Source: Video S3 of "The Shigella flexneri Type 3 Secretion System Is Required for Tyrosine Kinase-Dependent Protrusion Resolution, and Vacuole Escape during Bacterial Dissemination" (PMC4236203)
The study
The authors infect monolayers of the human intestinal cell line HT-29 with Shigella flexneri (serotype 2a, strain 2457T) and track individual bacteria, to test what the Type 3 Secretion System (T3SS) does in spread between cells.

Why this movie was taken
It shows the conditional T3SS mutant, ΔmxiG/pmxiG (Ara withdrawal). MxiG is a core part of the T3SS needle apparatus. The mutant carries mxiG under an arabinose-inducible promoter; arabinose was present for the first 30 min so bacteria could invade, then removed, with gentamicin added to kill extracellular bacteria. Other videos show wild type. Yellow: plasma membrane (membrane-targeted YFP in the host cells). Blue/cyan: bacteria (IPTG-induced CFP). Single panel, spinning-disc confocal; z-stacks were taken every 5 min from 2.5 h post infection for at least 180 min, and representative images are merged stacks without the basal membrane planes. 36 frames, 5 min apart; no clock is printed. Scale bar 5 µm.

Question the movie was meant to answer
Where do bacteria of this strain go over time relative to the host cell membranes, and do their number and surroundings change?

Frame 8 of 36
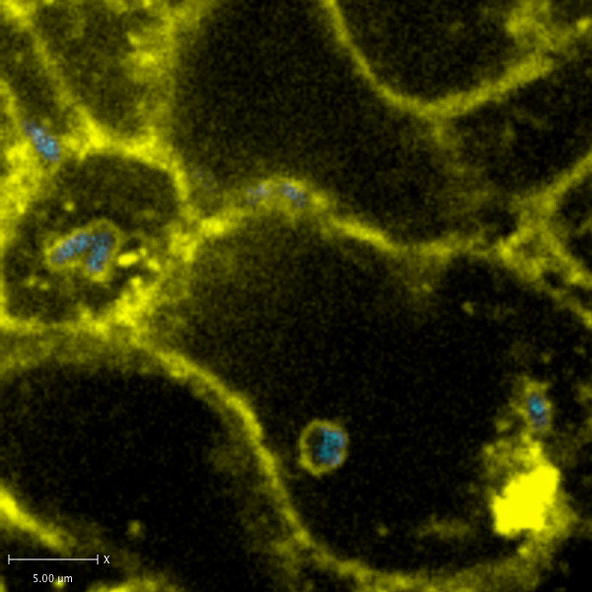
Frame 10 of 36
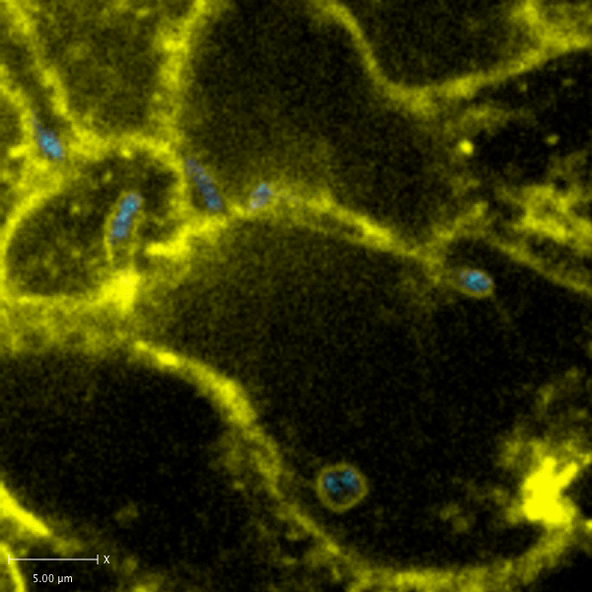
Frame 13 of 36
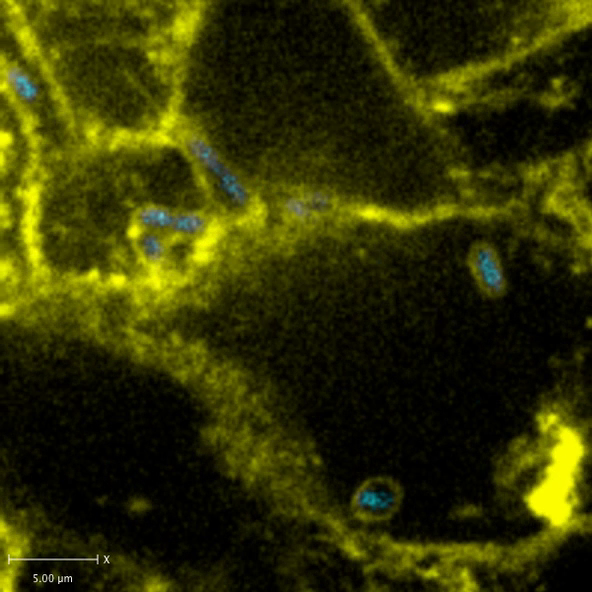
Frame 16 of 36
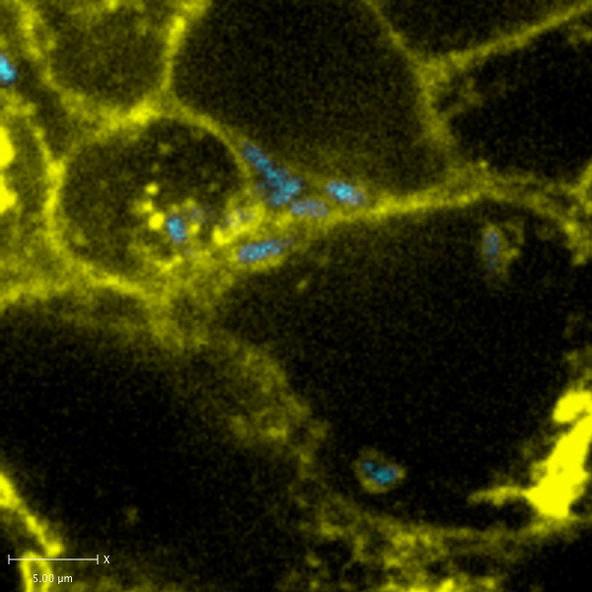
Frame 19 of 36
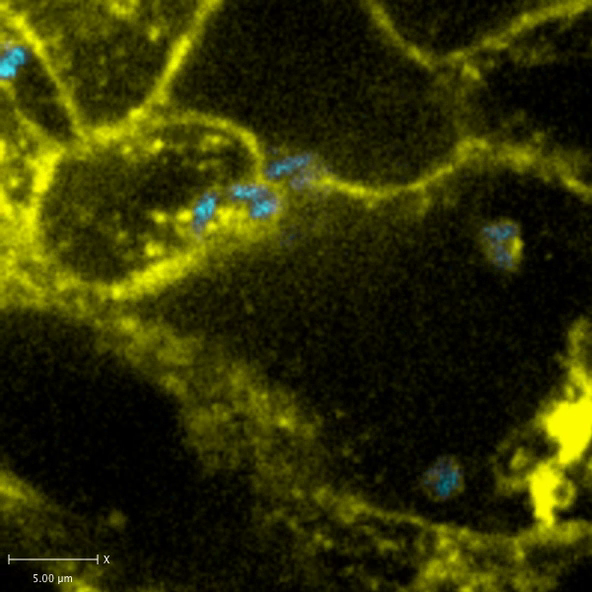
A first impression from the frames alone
Protrusion and pinching-off succeed, but the bacteria stay confined for the rest of the movie. Seen: a long YFP-lined protrusion (frames 2-3) becomes a free, closed vacuole by about frame 8. Its CFP then stays one compact group to frame 36, about 160 min after stalk loss, with no new protrusion or dispersal. Established: Shigella normally ruptures this double-membrane vacuole using T3SS effectors. Inference: the step that fails is vacuole escape rather than actin-driven protrusion or scission, which separates the mechanical and membrane-breaking parts of spread in one bacterium. The rim is barely resolved after about frame 25, so confinement in the last hour rests on clustering.

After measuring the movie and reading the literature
Secretion-deficient Shigella stays trapped after entering neighbouring cell
One Shigella bacterium that can no longer make a needed part of its secretion needle pushed into a neighbouring cell, was pinched off in a membrane bubble, and stayed there with its daughters as one group for over two hours, exactly as the source paper reports for this same bacterium.

What cannot be tested comes first. The movie has no reporter of membrane rupture, no measure of the remaining secretion apparatus and no late restoration of mxiG. So the cause of confinement, and whether both membranes are intact, rest on inference and on the paper's wider experiment.

Shigella spreads by pushing a membrane-covered finger into the neighbouring cell, having it pinched off as a double-membrane vacuole, and then breaking the vacuole. In this movie one bacterium was followed through the first two steps. Its protrusion at frames 2-3 loses its long stalk by frame 4, keeps a stub to frame 7, and is a closed round vacuole at frame 8. Its CFP stays one compact object in 35 of 35 frames, with no dispersal or new protrusion.

The first reader doubted the rim after frame 25. It is dim but continuous, 0.92-1.00 of the outline in 12 of 12 frames, and a ring is visible in the smoothed membrane channel. Free wild-type bacteria in Video S1 score 0.62-0.75, and presumed cytosolic mutants in S5 score 0.08-0.75. Against this, late rim contrast overlaps free wild type; frames 29, 31 and 36 do not beat randomly placed masks at the 5% level; and the rim fades more than reference membrane. Confinement of the group is seen; an intact vacuole at the end is likely.

Repeats are few. S5 shows membrane-lined, multiplying mutants, but in a branched structure. A second vacuole here keeps its rim in 17 of 17 frames, becomes two bodies and leaves view. S2 and S4 show protrusion failure.

The inference that escape rather than scission fails fits this one bacterium. For the strain it is too broad: 23 of 60 are trapped in vacuoles, but 28 of 60 fail at protrusion resolution and 15% escape. Protrusions also last longer and signal less.

Nothing here is new. Figure 5A shows this very bacterium at 0, 10, 30 and 180 min, with a membrane-only inset of the late ring, and states that it did not escape and divided into at least five. The movie's legend says vacuole escape failure. Later papers on ipgB1 and ipaC examine escape in more detail. The first reader correctly recovered the movie's intended message.

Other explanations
1. Late partial or silent rupture, bacteria still clustered (about 10-15%). For: rim fades more than reference membrane; late contrast overlaps free wild type; frames 29, 31 and 36 not significant alone. Against: continuity 0.92-1.00 in 12 of 12 late frames, above all three free wild-type frames; the paper's 180-min membrane-only inset shows a ring. Untested: rupture marker.
2. Still-tethered vacuole-like protrusion (about 10%, can coexist with the best explanation). For: basal planes are omitted and the stub persists to frame 7. Later work defines tethered intermediates (abstract). Against: no neck seen from frame 8. Untested: full z-stack.
3. Loss of actin motility rather than the vacuole holds the group (about 5%). For: a slightly lower share of mutants form protrusions (75% versus 97.5%). Against: tails and speed equal in the cytosol (Fig 2), and a rim is present.
4. Identity switch with the second vacuole in the same cell (under 3%). Against: both tracked separately.

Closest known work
Nearest, opened: PMC4236203 (source). Same bacterium, same claim, plus counts. Nothing is left as new except my rim measurements.
PMC12421969 (opened, passages): IpaC-deficient bacteria retained in double-membrane vacuoles during spread; differs in gene, and examines T3SS activation and whether one or two membranes are intact.
PMC8903249 (opened, passages): ipgB1 mutant fails vacuole escape in 35% versus 8% of wild type in HT-29 cells, with protrusion failure not significantly different, so a cleaner separation of the steps; it also states that T3SS-deficient mutants completely fail to escape.
PMC12165337 (not opened, abstract only): tethered vacuole-like protrusions precede true vacuoles.
The source credits earlier electron microscopy of conditional T3SS mutants in secondary vacuoles of non-intestinal cells (those papers not opened).

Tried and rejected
Rim contrast alone as proof of confinement: rejected, overlaps free wild type. Single-frame significance of the late rim: rejected for frames 29, 31 and 36. Counting the second vacuole as a second escape failure: rejected, it leaves the field. Counting S5 as a clean closed vacuole: rejected, branched structure. Growth arrest from the area plateau after frame 21: rejected, since stacking in projection hides growth. General fading as the whole cause of rim dimming: rejected.

